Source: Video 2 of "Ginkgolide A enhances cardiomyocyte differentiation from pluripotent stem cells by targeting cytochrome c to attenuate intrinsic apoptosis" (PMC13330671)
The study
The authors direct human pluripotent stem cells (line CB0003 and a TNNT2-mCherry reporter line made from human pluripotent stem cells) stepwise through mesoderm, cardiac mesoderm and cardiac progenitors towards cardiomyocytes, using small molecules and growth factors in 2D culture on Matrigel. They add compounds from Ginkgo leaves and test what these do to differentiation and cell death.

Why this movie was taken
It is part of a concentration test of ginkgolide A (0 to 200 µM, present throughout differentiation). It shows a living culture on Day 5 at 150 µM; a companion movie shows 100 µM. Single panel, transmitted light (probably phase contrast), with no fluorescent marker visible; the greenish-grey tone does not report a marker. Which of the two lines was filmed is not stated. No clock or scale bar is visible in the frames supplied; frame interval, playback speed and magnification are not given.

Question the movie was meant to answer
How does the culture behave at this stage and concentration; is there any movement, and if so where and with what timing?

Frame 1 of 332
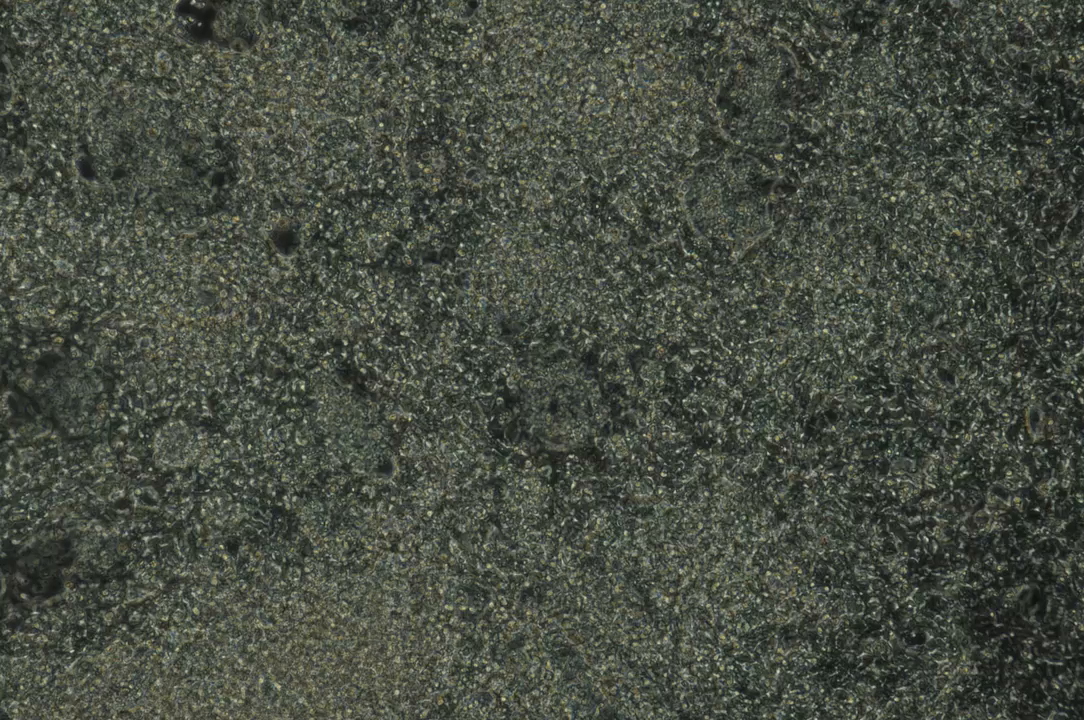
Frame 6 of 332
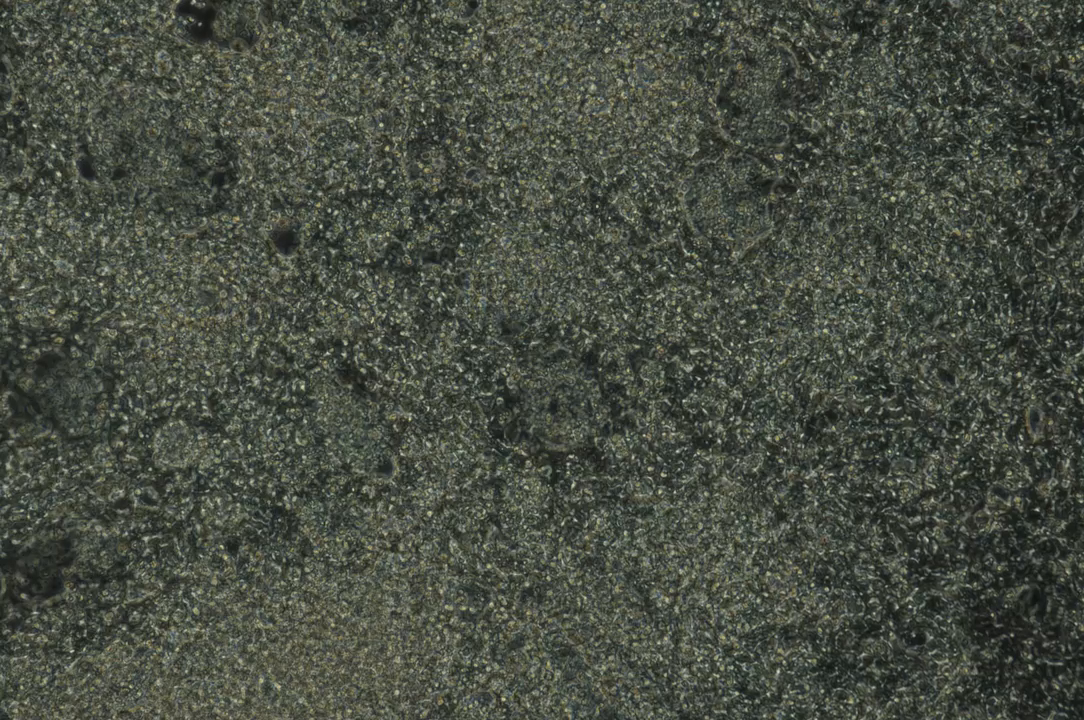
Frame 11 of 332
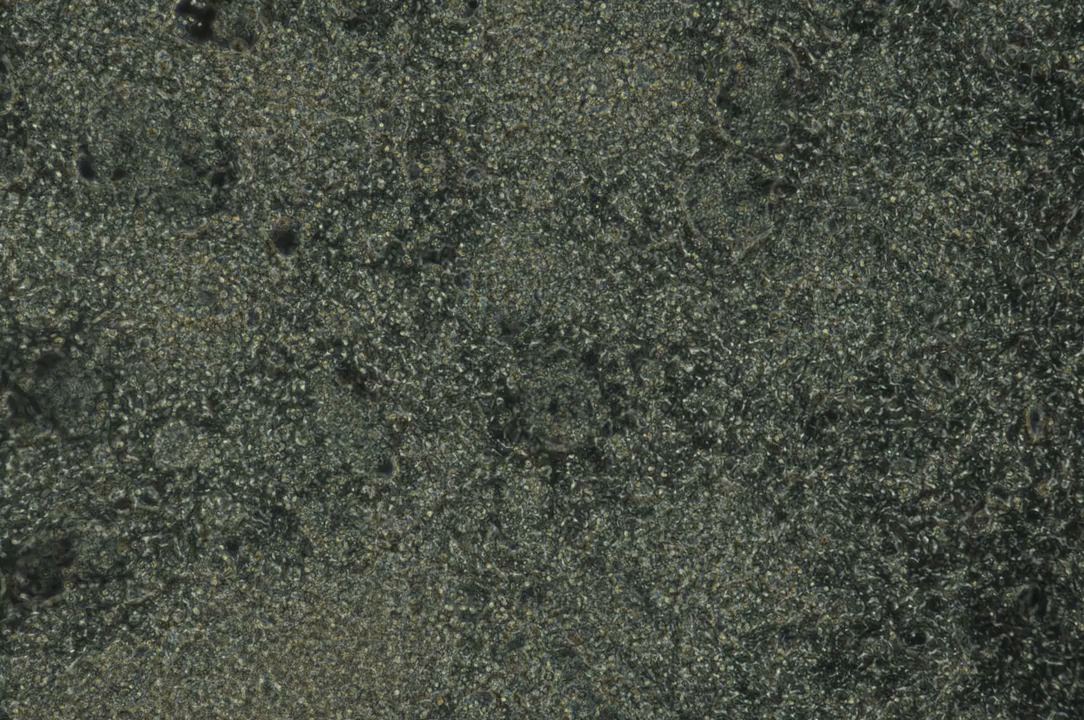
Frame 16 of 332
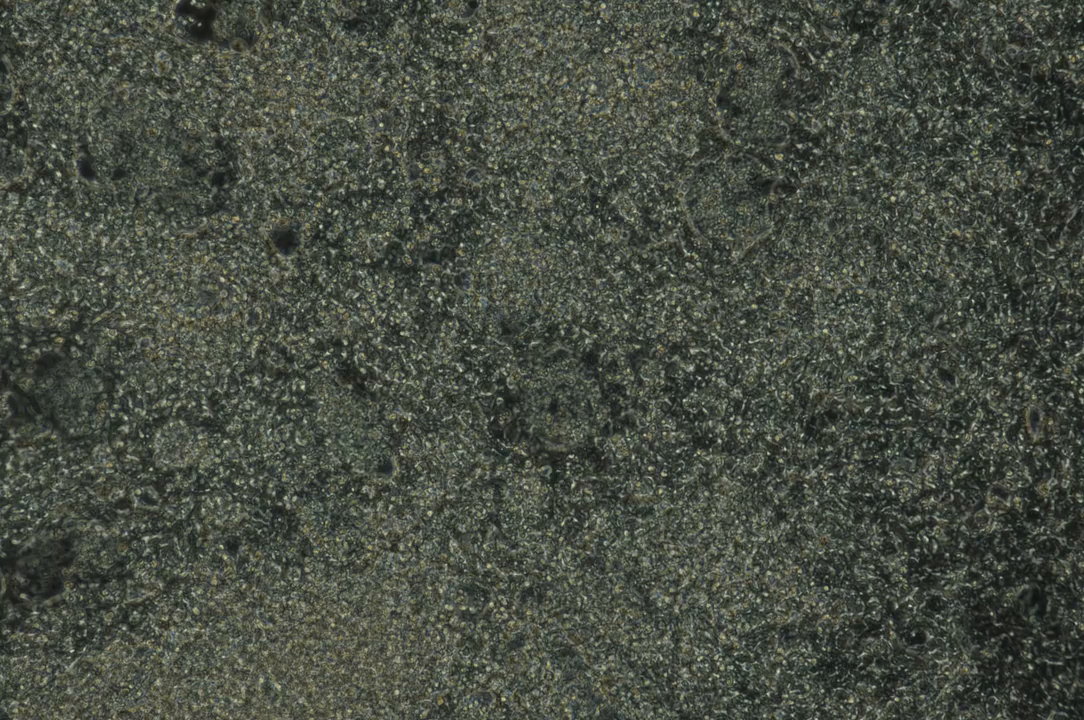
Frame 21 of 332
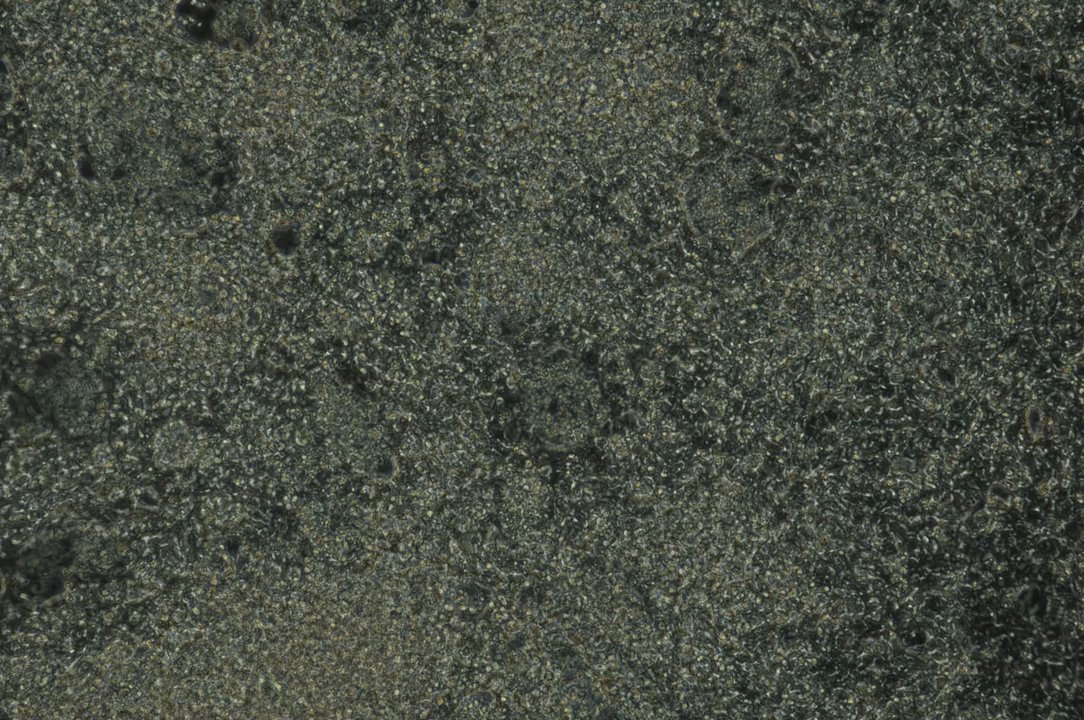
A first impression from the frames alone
Regular, field-wide beating already on Day 5. Notes: seventeen pulls, mean spacing 19.7 frames, none missed, with a fast pull and slow recoil. Established: human pluripotent cultures are commonly reported to start beating from about day 7, often as scattered foci. Here much of the field already follows one rhythm. Inference: differentiation may be running early, by protocol, cell line, day-count convention or compound. No untreated culture is shown, so ginkgolide A cannot be credited.

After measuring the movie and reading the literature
Day 5 human heart-cell layer already beats regularly
A human stem-cell layer treated with ginkgolide A moves to one steady beat on Day 5 of heart differentiation, but the paper itself already reports this, and no untreated culture was filmed to show that the compound is the cause.

One test matters most and cannot be run: no untreated Day 5 culture was filmed, so whether ginkgolide A causes the early beating is untested here. A second test, for active contraction across the whole field, was run and failed: net shortening is provable in only 4.7% of blocks, all at the right.

What is seen is clear. Heart muscle grown from human pluripotent stem cells usually starts to twitch about a week after mesoderm induction (established knowledge). In this single field at 150 µM, I followed local displacement in 1350 blocks. Of these, 1111 follow every one of 16 beat cycles, from 71-77% in the three left fifths to almost all on the right. The spacing is 19.76 frames with 2.6% variation, and no beat is missed; 16 or 17 peaks are counted depending on the part of the field. The movement is about 0.3 pixel at the median, larger at the looser right side, and test shifts of this size are recovered. Local directions differ, so the stage is not shaking. The pull is faster than the recoil in 76% of measured blocks. A jump at frame 300-301 occurs in both movies and is an encoding refresh.

The left lags the right by several frames. This fits spreading excitation, but a plane explains only half the variance, and reversing local motion is known on rigid plastic despite identical action potentials (PMC9299844).

The 100 µM movie is also regular (29.7 frames), but only 206 of 1350 blocks follow every cycle, and fast pull with slow recoil is absent. So regular beating repeats; field-wide beating does not.

The paper already says that first beating occurred on Day 5 at exactly these two concentrations and cites these two movies. Day 0 is mesoderm induction, so the day count is not the explanation. For a role of the compound: NKX2-5-positive cells are 26% without it and 90-93% with it on Day 5. Against: the basic protocol already expresses TNNT2 mRNA by Day 4, human heart organoids without it beat from Day 6 (PMC8390749), muscle-motor terms are negatively scored in treated progenitors, and the figure cited for Day 5 beating is captioned Day 8.

Verdict: real, and the source paper's own result. What is left as new is the measurement only. Blinded daily filming of vehicle and treated wells from Day 4 would settle the cause.

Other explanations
1. Camera, stage or compression artefact: under 2%. For: the encoding jump at frames 300-301 in both movies. Against: rhythm continues through it; periods differ between movies (19.8, 29.7); mixed local directions; injected shifts recovered.
2. One contracting area at right dragging a passive left side: about 25% for the far left. For: net shortening only at right; amplitude falls leftwards. Against: left patches move in their own directions, several frames later. Not settled; would need calcium or voltage imaging.
3. Early date from day counting: under 5%. Day 0 is mesoderm induction.
4. Protocol or line, not GA, as the main cause of early onset: about 45%. For: untreated TNNT2 mRNA high at Day 4; untreated beating described by Day 8, first day not given; GA-free human heart organoids from Day 6. Against: only 26% NKX2-5+ without GA at Day 5. Needs vehicle wells.
5. Non-cardiac rhythmic motion: under 3%; regular fast twitches and NKX2-5 data argue against, but no marker was imaged in this field.

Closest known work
Nearest: PMC13330671 (source; opened), same movies and same finding. Left as new: only the measurement (regularity, share of field, lag), not the biology.
- PMC8390749 (opened): human heart organoids without GA beat 'as early as day 6'. Same: close onset in human cells. Differs: 3D, a day later.
- PMC9299844 (opened): hiPSC-cardiomyocyte monolayers on rigid plastic show multiphasic local motion despite identical action potentials. Same: reversing local motion as in a check. Differs: later, commercial cells. It weakens any conduction reading of the lag.
- PMC5059139 (opened): mouse crescent, first beating foci generally share one rate; calcium waves propagate, even through non-contractile tissue. Same: early common rhythm. Differs: mouse.
- PMC13248853 (opened): cardioids start around Day 9; later onset.
- PMC10163040, PMC12465181, PMC6592905 (opened): no Day 5 onset in the passages read.

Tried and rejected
- Active contraction wave by net shortening: failed; 4.7% of blocks at 150 µM, 0.3% at 100 µM. At 100 µM most significant blocks show net stretch instead.
- Plane-wave lag: R2 0.47 at 150 µM; about half the timing variance is not a plane. Odd/even r 0.72. At 100 µM r 0.37 on 187 blocks, unreliable despite plane R2 0.67.
- Fast pull, slow recoil at 100 µM: not seen, 8.9 versus 9.4 frames, 45% of 44 blocks.
- Sparser means stronger: only weak correlation with darkness (rho -0.27).
- Dose effect on rate or extent: one field per dose, no clock; not claimed.
- Beats per minute or conduction speed: no clock or scale, and no source file in the sandbox. Whole-frame difference alone was noisy from compression.

